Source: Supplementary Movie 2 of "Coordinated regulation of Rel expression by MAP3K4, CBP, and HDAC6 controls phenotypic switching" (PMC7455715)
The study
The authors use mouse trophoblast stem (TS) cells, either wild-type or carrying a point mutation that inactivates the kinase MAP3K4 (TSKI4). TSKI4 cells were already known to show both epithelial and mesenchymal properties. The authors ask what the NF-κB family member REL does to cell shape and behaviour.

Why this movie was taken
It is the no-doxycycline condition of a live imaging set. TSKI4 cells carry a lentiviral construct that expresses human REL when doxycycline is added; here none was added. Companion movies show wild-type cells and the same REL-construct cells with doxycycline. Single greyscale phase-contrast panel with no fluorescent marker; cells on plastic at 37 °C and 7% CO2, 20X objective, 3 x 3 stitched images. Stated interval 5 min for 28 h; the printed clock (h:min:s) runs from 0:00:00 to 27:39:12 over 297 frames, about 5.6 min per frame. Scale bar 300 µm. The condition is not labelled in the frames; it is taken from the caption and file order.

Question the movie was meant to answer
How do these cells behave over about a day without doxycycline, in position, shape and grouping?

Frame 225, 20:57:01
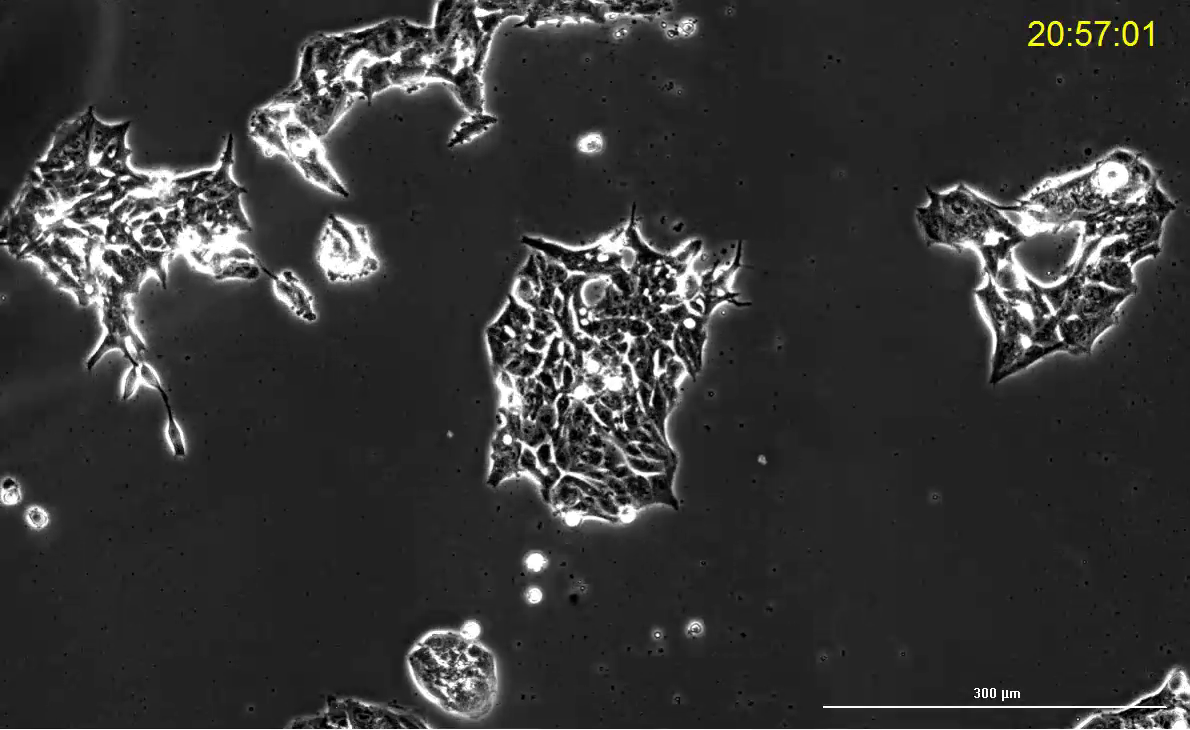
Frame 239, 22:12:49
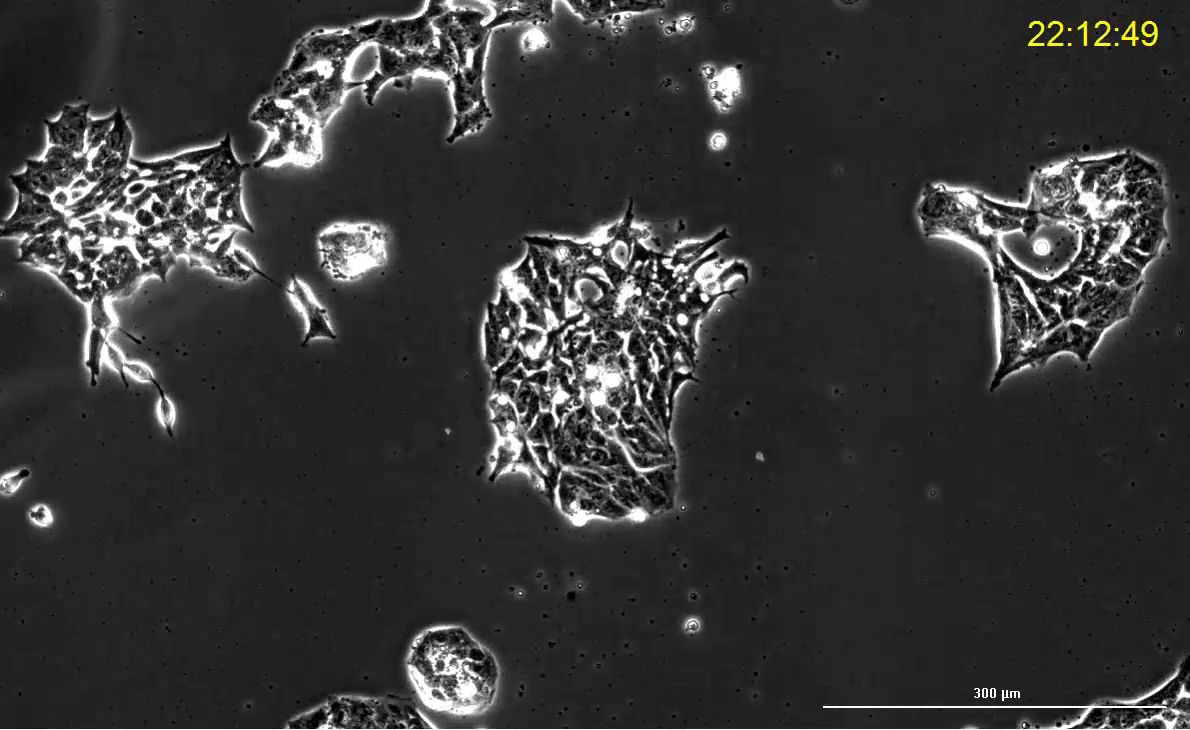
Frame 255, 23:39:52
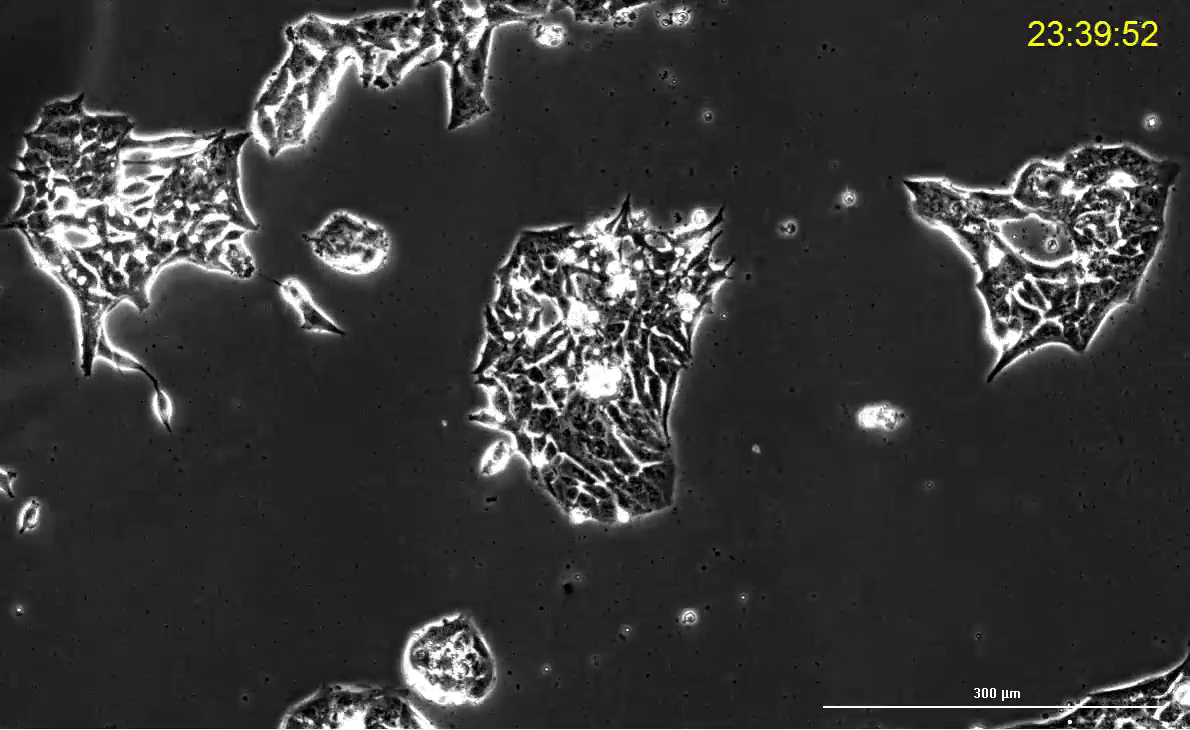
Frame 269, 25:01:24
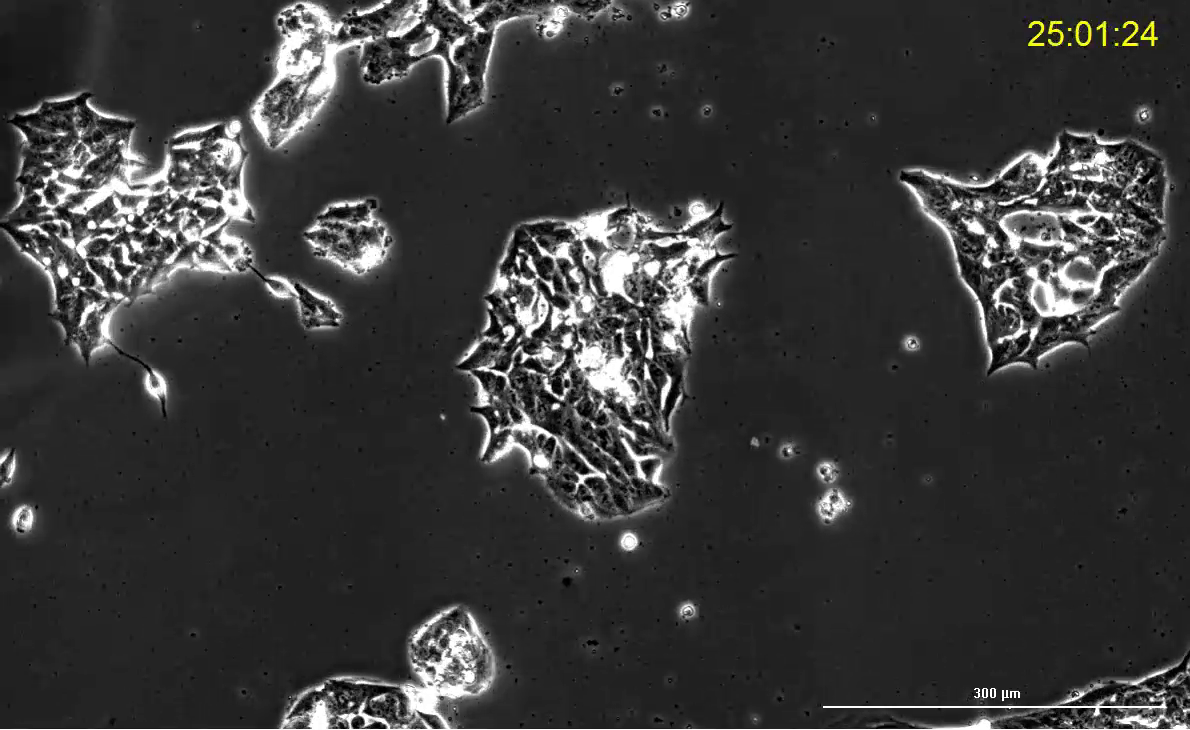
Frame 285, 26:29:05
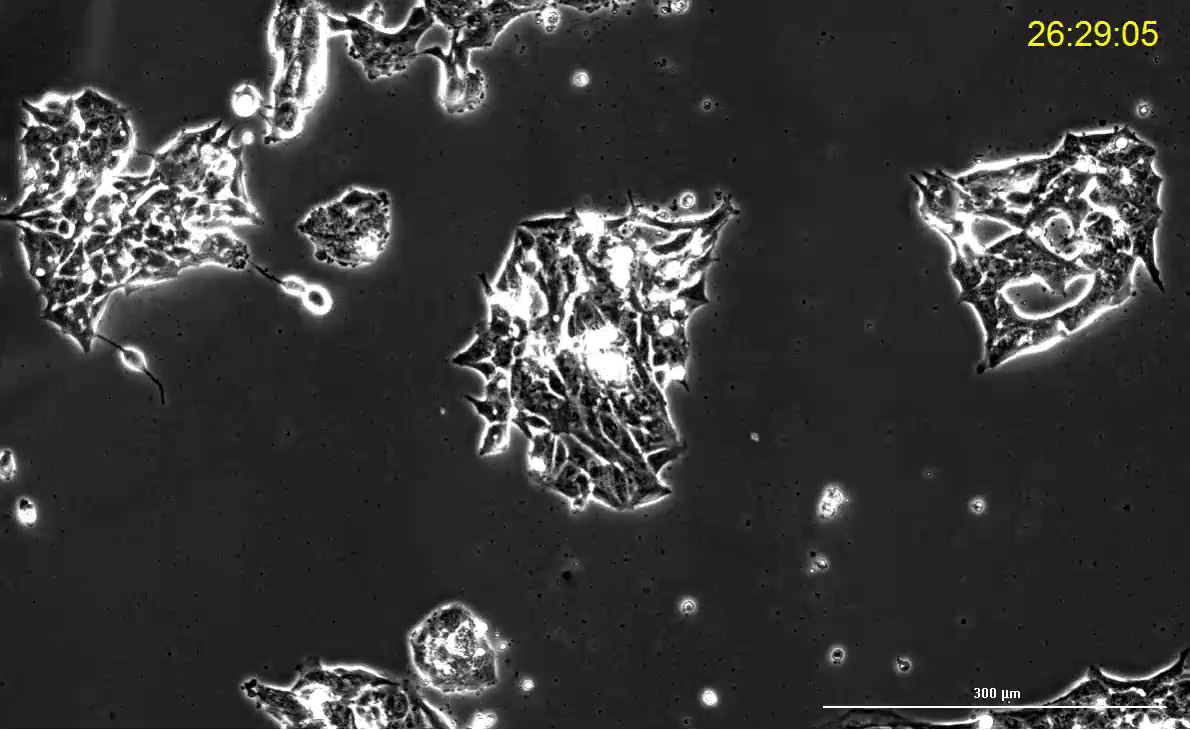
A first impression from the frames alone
Mitotic rounding of the outer cell is followed within about 25 min by recapture of a tethered cell that had stayed out for hours. The strand holds a spindle away from the colony from about 20:57, with brief fading. Distance changes little until the outermost cell rounds (26:29) and divides (doublet by 26:52). By 27:15 the tethered cell and one probable daughter are at the colony tip. Cells are known to weaken substrate adhesion when they round for mitosis. I infer that the outer cell was the distal anchor of a loaded strand, so division may have released it and let tension reel the cells in. Division would then decide who rejoins a group, a link the background does not mention. This is one event, and active crawling back is possible.

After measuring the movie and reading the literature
Tethered cell moves inward with and without division
A cell hanging off a stem-cell colony by a thin strand moved inward when its outer neighbour divided, but it had made a similar inward move about 100 minutes earlier without a division, and one other tethered cell returned to the colony without dividing, so this single event does not show that division brings cells back.

Off the lower-right tip of the left colony, a spindle cell and an outer partner are joined to the colony by a thin strand. The first reader proposed that the partner's division freed a stretched strand and brought the cell back. The decisive tests, cutting the strand and imaging adhesion, cannot be done on this movie, and there is one mitosis, so no comparison of rates is possible.

The division is real: round at frame 285, doublet at 288, two cells by 292. The inner cell does move in, its edge going from 54.5 to 32.7 µm along the axis in four frames.

The quiet period claimed beforehand is not there. A scan of frames 223-290 finds three inward moves of at least 8 µm in four frames, and one of the three follows rounding. The move at 265-269 took place with the partner spread, and then reversed. The one at 278-282 ends as the partner starts to narrow, so it may belong to mitotic entry. During rounding itself the inner cell moved outward.

The one other tethered cell followed, at the colony's lower left, moved about 38 µm towards the colony on a curved strand without rounding or dividing, and was at the edge at the end. Inward movement and return therefore do not require division in these two cells.

Several measurements speak for the first reader. The mitotic move is the largest of the three at every setting, both cells moved inward together, and the strand was straight within 1 µm at frames 282-286. It was equally straight during the non-mitotic move at 268-270, so straightness does not decide.

The ending was partial. From 289 the cell body moved away from the strand base again, the strand swung sideways with the upper daughter, and the other daughter left.

I think it about 60% likely that the step is one of several back-and-forth moves of the cell body, with division helping at most, and about 25% likely that mitotic release was the main cause. What drives either is untested. The nearest paper opened reports weak matrix adhesion and stronger neighbour adhesion in mitosis (PMC10104879); only this single sequence would be new. Fig. 3, Fig. 4 and the supplementary passages read do not report it, and three other movies gave no comparable event.

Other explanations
1. Mitotic release of a loaded strand as the main cause, about 25%. For: timing, largest edge move of three, both cells carried inward, strand straight at 282-286; mitotic loss of matrix adhesion with kept cell-cell adhesion is known (PMC10104879). Against: 1 clean and 1 possibly pre-mitotic inward move before rounding; outward move while rounding; a visible kink at 271; return of the other tethered cell without division. In a lower-left chain, the upper cell rounded and divided (about 208-216) without evident reeling in of its neighbours, judged by eye, but that chain was not tied to a colony.

2. Crawling of the upper daughter as sole cause, about 10%. For: the strand swings with it after 289. Against: the 285-288 step precedes separation of the daughters.

3. Colony edge moving outward, or image drift: rejected. Automated colony edge 33.6 µm at 285 and 24.9 µm at 289, i.e. not outward; the edge reading itself jumps (37.9 at 286), so the cell-edge series is the safer measure. Drift is about 2 px over these frames.

Unassigned: about 5%.

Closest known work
Nearest opened: PMC10104879 (passages). Mitotic HeLa and other cells fail to strengthen matrix adhesion and strengthen adhesion to neighbours. Same: a rounded cell that keeps hold of its neighbour could be carried with it. Differs: force spectroscopy, no tethered outlier or colony.

PMC7614879 (opened, passages): daughters respread along retraction fibres into the mother's footprint; Ras-V12 severs fibres and daughters escape it. Same: daughters leaving the mother's position. Differs: MCF10A with Ras, no colony tether.

PMC9106588 (opened, passages): kindlin degradation drives adhesion disassembly and rounding at mitotic entry. Same: the proposed release step. Differs: no outcome for attached neighbours in the passages read.

PMC7423972 (opening only): review of mitotic rounding mechanics.

LEFT AS NEW: only the single sequence in which a tethered pair moved inward after the outer cell divided; its cause is not shown. My title/abstract searches gave no paper on division returning a tethered cell.

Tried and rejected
A mitosis screen gave no printed output and was rerun on the main movie and Movie 4. It did not list the target cell (round for about 3 frames and touching its neighbour), so its counts are not used as frequencies.

Fourteen Movie 4 and seven main-movie candidates from it were viewed; none is a colony-tethered cell with a dividing partner.

Frames 171-177: the outermost cell at the same tip rounds without an evident doublet, then moves outward on a strand. Not counted as a mitosis.

Strand bend as a test of tension does not discriminate: straight in both kinds of move.

Gap closure as the only measure was dropped as sole evidence because it depends on the colony edge and on threshold: the mitotic 285-289 value ranges 8.3-20.5 µm across settings. The gap series also marks 235-239 at four settings, where the cell edge did not move inward by 8 µm.

Phase correlation for drift was unstable, replaced by tracked specks. Lower-left halo tracking fails after about frame 287.

